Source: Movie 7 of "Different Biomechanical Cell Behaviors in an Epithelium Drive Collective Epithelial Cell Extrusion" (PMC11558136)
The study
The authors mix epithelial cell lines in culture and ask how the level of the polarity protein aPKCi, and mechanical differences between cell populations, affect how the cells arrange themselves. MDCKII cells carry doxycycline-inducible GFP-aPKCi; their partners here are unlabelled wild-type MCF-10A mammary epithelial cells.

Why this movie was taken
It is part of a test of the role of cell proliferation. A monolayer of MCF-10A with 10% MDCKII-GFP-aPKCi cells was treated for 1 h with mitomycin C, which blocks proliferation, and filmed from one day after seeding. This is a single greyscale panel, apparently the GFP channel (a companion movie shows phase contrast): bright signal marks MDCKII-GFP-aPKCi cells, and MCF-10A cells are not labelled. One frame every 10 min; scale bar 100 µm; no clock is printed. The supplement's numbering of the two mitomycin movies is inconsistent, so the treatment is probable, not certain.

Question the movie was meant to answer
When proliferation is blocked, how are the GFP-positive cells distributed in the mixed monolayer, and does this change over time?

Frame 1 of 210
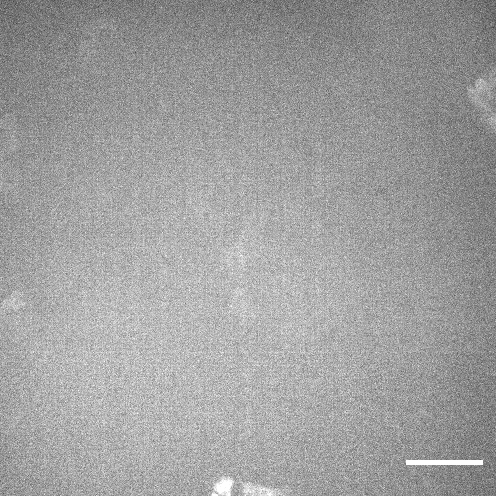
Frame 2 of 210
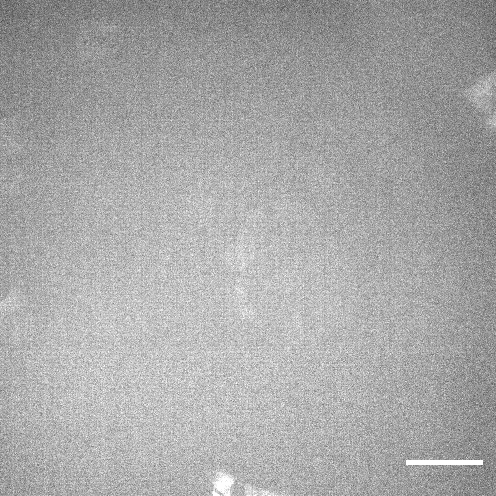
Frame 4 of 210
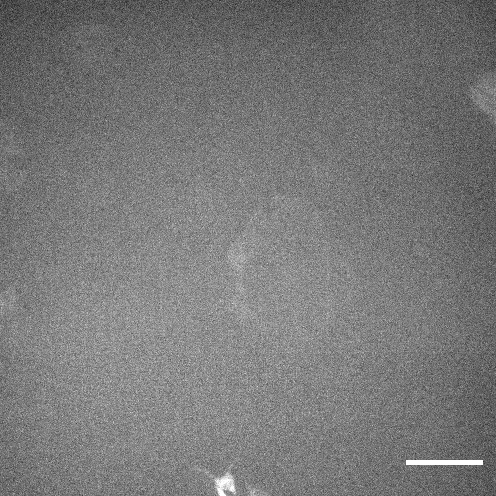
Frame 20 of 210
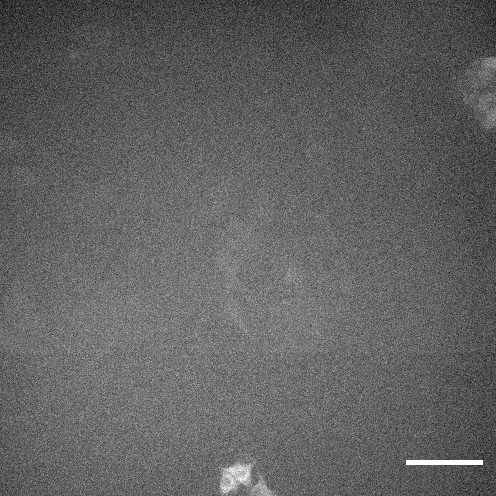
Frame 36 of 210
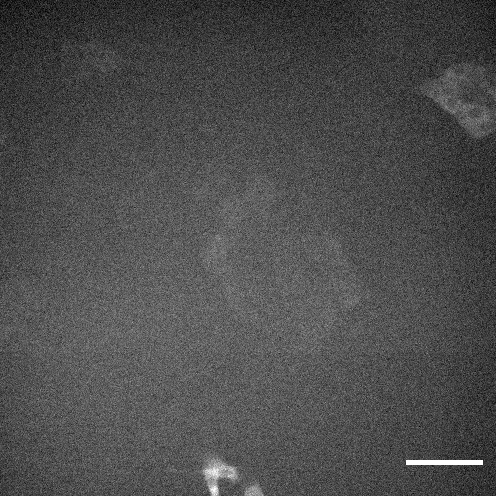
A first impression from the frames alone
Central island expands one-sidedly, toward the flank that carries the GFP-bright edge cells. The notes report growth in area, but the borders move very unequally. Read roughly from the sheets, the left and upper borders each move outward by about 100-120 µm, the right border gains only about 20 µm, and the lower border ends slightly inward. The island therefore enlarges and shifts toward the upper left, with the GFP-aPKCi-bright edge cells on the advancing side. Passive flattening of every cell should expand an unopposed island more evenly. Biased crawling by these edge cells, uneven resistance from MCF-10A cells, or flow of the whole sheet could explain the bias (inference). The right-margin group also shifts upward, so flow or stage drift may account for part of the vertical component.

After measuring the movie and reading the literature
Cell island grows and shifts to one side
In one film, a patch of MDCK cells inside a breast epithelial sheet nearly tripled its area in 21 hours while its left and upper edges advanced over 100 µm and its lower edge fell back; flow of the whole sheet explains part of the sideways shift, the upward shift has no tested cause, and the brighter edge cells lie on the advancing flank but are not shown to drive it.

Three tests the causal claim needs could not be run: another island with GFP, traction beneath this one, and a perturbation of the bright cells. One test I could run, neighbour density, came out against my own earlier explanation. The geometry stands; the cause does not.

Seen, in 1 of 1 island and both channels: area rises 2.86-fold in frames 1-129, about 21 h; left, upper-left and upper borders advance 114, 146 and 123 µm; the right gains 18; the lower falls back 34. Uniform stage drift cannot explain it, since MCF-10A move 75 µm left on one side and 21 µm right on the other in the same frames. The debris track is supportive but imperfect.

The sheet itself flows left, also far below the island. Fitted away from it, that flow supplies 27-30 of 47 µm leftward but 6-9 of 79 µm upward; after removing it and even growth, the upper left is 63 µm ahead and the lower border 84 µm behind. Sheet flow is therefore a partial cause. In untreated films without GFP, the island followed the flow in 2 of 3 flowing intervals and opposed it in one; 1 of 2 films showed a similar one-sided advance.

Uneven resistance was my first guess. A nucleolus count, noisy but uniform in method, puts MCF-10A densest at the upper left, top and upper right and sparsest lower left. The island moved toward the denser side, so the density-gradient rule of PMC9276766 does not account for it. Compression at the upper left is transient, and stretching below is partly far-field.

Bright edge cells do sit on the advancing flank: edge GFP at frame 15 aligns with total and flow-corrected advance at the floor of a rotation test (p 0.04), except the residual at frame 129 (p 0.12). Yet only 1 of 8 intervals aligns at p<0.1, and the last is opposite. Rim cells lie along the border in phase. Coincidence is shown; leadership is untested. The direction also changes after frame 129 (by eye).

The nearest paper is the source itself. It reports anisotropic early expansion by aspect ratio, area growth under mitomycin (Fig. S2A), and net traction that starts non-zero (Fig. 3B), which would permit such movement. PMC6110746 shows one-sided MDCK outgrowth arising from followers without special edge cells. What is left as new is one flow-corrected, direction-resolved island track: real, modest, and in need of many islands with GFP, density and traction recorded together.

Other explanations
GFP-bright edge cells lead (0.22). For: over 24 sectors, edge GFP at frame 15 correlates with total advance (r 0.54) and with the flow-corrected residual at frames 60 and 110 (r 0.54, 0.50), each at the floor of the rotation test (p 0.04 = 1 of 24 rotations). Against: residual at 129 r 0.46, p 0.12; interval by interval the alignment reaches p<0.1 in 1 of 8 intervals (15-30, r 0.70, p 0.08) and r is 0.02, 0.28, 0.19, 0.26, -0.13, 0.08, -0.67 in the others. In 8 sectors rho is at least 0.5 in 3 of 8. At frame 110 the brightest sector, LL, then advances 1 µm. Rim cells lie along the border without obvious lamellae in 4 of 4 frames inspected by eye. Overall alignment with one flank is real; driving is untested.
Bright rim is a consequence, e.g. squeezed, taller cells (0.1). Bright from frame 1, so expression differences fit equally; not separable in widefield.
Sparser neighbours / density gradient at UL (0.05). Density proxy against it; the sector texture proxy also gave UL 14.7, the highest. A small open patch at the upper left exists in frame 1.
Even spreading plus sheet flow alone (0.1). Leaves UL +63 and Lo -84 µm.
Stage drift (<0.03), display fading or seam (<0.03): opposite flows in one field; phase agrees, although mean GFP grey falls from 159 to below 1 by frame 131.

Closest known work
PMC11558136 (source; opened): nearest. Same cells; anisotropic early expansion, area growth under mitomycin, early net traction. Left as new: a direction-resolved, flow-corrected displacement of one enclosed island, n = 1.
PMC9276766 (opened in passages): colliding monolayers displace less dense tissue, with PIV. Same: boundary motion with tissue flow. Differs: side-by-side millimetre sheets; and here the density proxy points the opposite way, so it does not explain this case.
PMC6110746 (opened in passages): MDCK leader cells at a free wound edge arise stochastically from stress in the followers 2-6 layers behind. Same: one-sided advance without special edge cells is possible. Differs: free edge, no MCF-10A, no aPKCi.
PMC7075903 and PMC2762617 (search summaries only): long-range flow in confluent sheets; aPKC at the leading edge of NRK cells. Leads, not tests.

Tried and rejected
Sparse neighbours at the upper left: my earlier favourite, dropped after the count. Sheet flow as the full cause: over half of x, about a tenth of y. Bright edge cells as steady leaders: 1 of 8 intervals. Debris as proof of no drift: weakened, replaced by opposite flows. First PIV run failed, replaced (synthetic shift recovered, forward-back error 0.4 px). PIV area ratio inside the island, 2.09, falls short of the contour's 2.86, so near-border tracers are not fully reliable. Proliferation block not verified: apparent dividing pairs in phase, and the outside nucleolus count rises from 587 to 779 although the outside area shrinks; detector changes or inflow could contribute.

